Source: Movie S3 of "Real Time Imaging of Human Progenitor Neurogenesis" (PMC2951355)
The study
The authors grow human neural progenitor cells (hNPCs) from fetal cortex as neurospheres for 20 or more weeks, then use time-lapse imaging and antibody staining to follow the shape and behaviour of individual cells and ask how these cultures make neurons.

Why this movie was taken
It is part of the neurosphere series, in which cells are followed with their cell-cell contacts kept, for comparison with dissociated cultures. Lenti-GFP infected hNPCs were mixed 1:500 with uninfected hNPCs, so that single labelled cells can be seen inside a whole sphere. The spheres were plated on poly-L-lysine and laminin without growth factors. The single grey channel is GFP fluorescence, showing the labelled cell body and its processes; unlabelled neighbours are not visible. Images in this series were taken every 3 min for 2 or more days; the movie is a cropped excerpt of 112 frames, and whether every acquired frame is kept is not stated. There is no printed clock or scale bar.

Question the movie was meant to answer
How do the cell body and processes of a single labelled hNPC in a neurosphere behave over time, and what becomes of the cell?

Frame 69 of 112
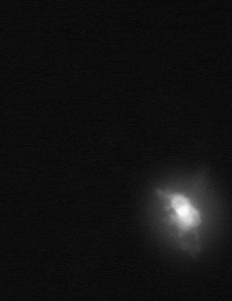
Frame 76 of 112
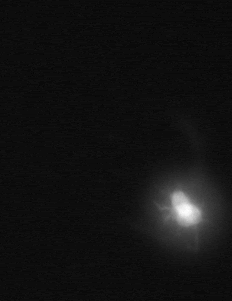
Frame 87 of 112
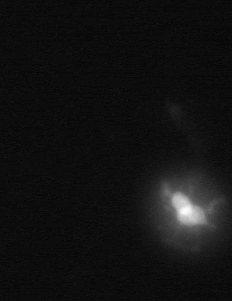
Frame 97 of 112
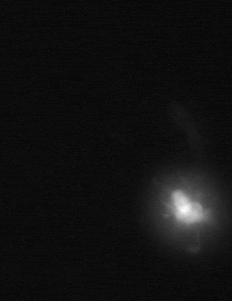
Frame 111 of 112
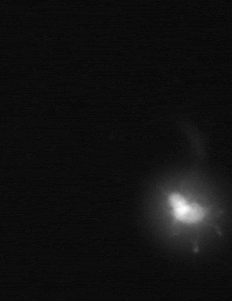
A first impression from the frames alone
Daughters regrow processes into the routes the mother abandoned. Seen: a blurred process grows out along the curved proximal course of the mother's longer process, a fainter one follows the curved path of her left process around frames 73-80, and the persistent lower strand ends near the site of her short arm. Three matches are harder to explain by chance than one. Established: in other cells, daughters can respread along retraction fibres into the mother's footprint. Inference: a retained fibre, deposited matrix, or a gap between unlabelled neighbours preserves the routes. It matters because daughters could recover the mother's connections without visibly inheriting her fibres.

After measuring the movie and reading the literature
Daughter cells partly regrow their mother's arms
In one dividing human neural progenitor, after both long arms were pulled in, one new arm grew back along the first bend of an old arm and a fainter one briefly appeared on the other old route, but neither got close to the old tips and both later shortened.

The tests that would settle the cause could not be run: there is no membrane label, no view of neighbours, no depth, no ablation and only one division. Movie S4, the one related case, partly goes against a general rule, because its new process leaves its mother's route at the bend.

Within those limits, part of the first reader's observation holds. The mother pulls in two long arms, rounds and divides. From frame 70 a new process climbs from the soma and bends where her upper arm bent, until about frame 79. It lies 3.7 px RMS from her line in frames 1-10. With ten degrees of tilt allowed it beats all 65 rotated and mirrored control paths in every window after frame 69. But it is not an exact retracing. It lies 8.5-10.2 px from her position just before mitosis, and at her exact averaged line the score is negative in frames 73-80 and 93-112. It shares a corridor and a bend.

A fainter arc returns to her left route, within about 2 px at most columns. It beats the rotated controls, but once mirrored arcs are added it wins only narrowly, 0.68 against 0.64, and only in frames 73-80. The third match, the lower strand, belongs to this same route, since her left process reached the soma through it. Two other protrusions match nothing. The new upper process stops far short of the old tip and shortens; the arc goes too. Nothing suggests recovered connections.

What keeps the corridor is untested. A gap between neighbours, matrix, or a very thin fibre would all fit. The paper's own option, a process emptied of GFP that refills, is unlikely in its S4 form: S4 keeps about 28% of its ridge signal, the upper route here about 4%. Yet that small excess recurs in all three windows, and the arc ranks first of 113 by a margin of only 0.01 while the cell is round. A nearly empty fibre, or fixed background under the arc, cannot be excluded.

Source Fig. 5D shows the regrown process, but the paper describes only complete retraction and two multipolar daughters. Nearest in print, human neuroepithelial daughters regrow processes after full retraction, often at a different position, and adherent daughters respread along retraction fibres. What is left is one new example of a known kind, with one clear match and one weak one.

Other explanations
1. Evacuated fibre that refills, as the paper describes for some asymmetric divisions. For: return in about 27 min over 66 px at 3 min per frame; slight excess ridge signal on the upper route and a first-place but marginal rank on the arc while round. Against: tips travel inwards; S4's evacuated fibre keeps about 28% of its background-corrected ridge signal, S3's upper route about 4%. This comparison is one movie against another with different focus. An S4-like fibre about 10%; an ultrathin or nearly empty one cannot be excluded.
2. Chance. For: direction alone is weak, with about three matches and two non-matches; one cell. Against: the shared bend. About 15% for the upper process, 30% or more for the arc.
3. Cortical memory of exit site. It could set the starting angle; it does not explain the bend. About 5%.
4. Halo or fixed background. Very unlikely for the upper process (moving front). For the arc it is a live rival, because the arc already ranks first of 113 by 0.01 in the round phase and wins narrowly later; about 15%.

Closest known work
Nearest: PMC5290330 (passages read). Human neuroepithelial cells retract the basal process in 40/40 mitoses and both daughters regrow one, with growth cones. Same: retraction and regrowth in human neural progenitors. Differs: the regrown position is often distinct from the parent's. What is left as new: one regrown process sharing the bend of the retracted one, in one cell.
PMC7614879 (passages read): daughters respread along retraction fibres into the mother's footprint. Same principle; differs in MCF10A cells and footprint overlap instead of long curved processes in a sphere.
PMC7619237 (passages read): isomorphic mitosis keeps pre-mitotic form; here the cell rounds fully.
PMC2951355 (source): processes kept or evacuated and refilled in asymmetric divisions.

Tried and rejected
Three independent matches: rejected, two routes at most. Exact retracing of the upper path: rejected, the exact-path score is negative in f73-80 and f93-112. Arc clearly above all controls: weakened by adding mirrored arcs. 'No ridge at all during rounding', which I wrote before: withdrawn, as small excesses exist. Haze as a proven retained fibre: rejected, broad and patchy. Direction-only chance test: too weak. Recovery of the mother's connections: no support. Which daughter owns each process: not resolvable in the halo. Physical lengths: the bar in Fig. 5 has no stated length in its legend.

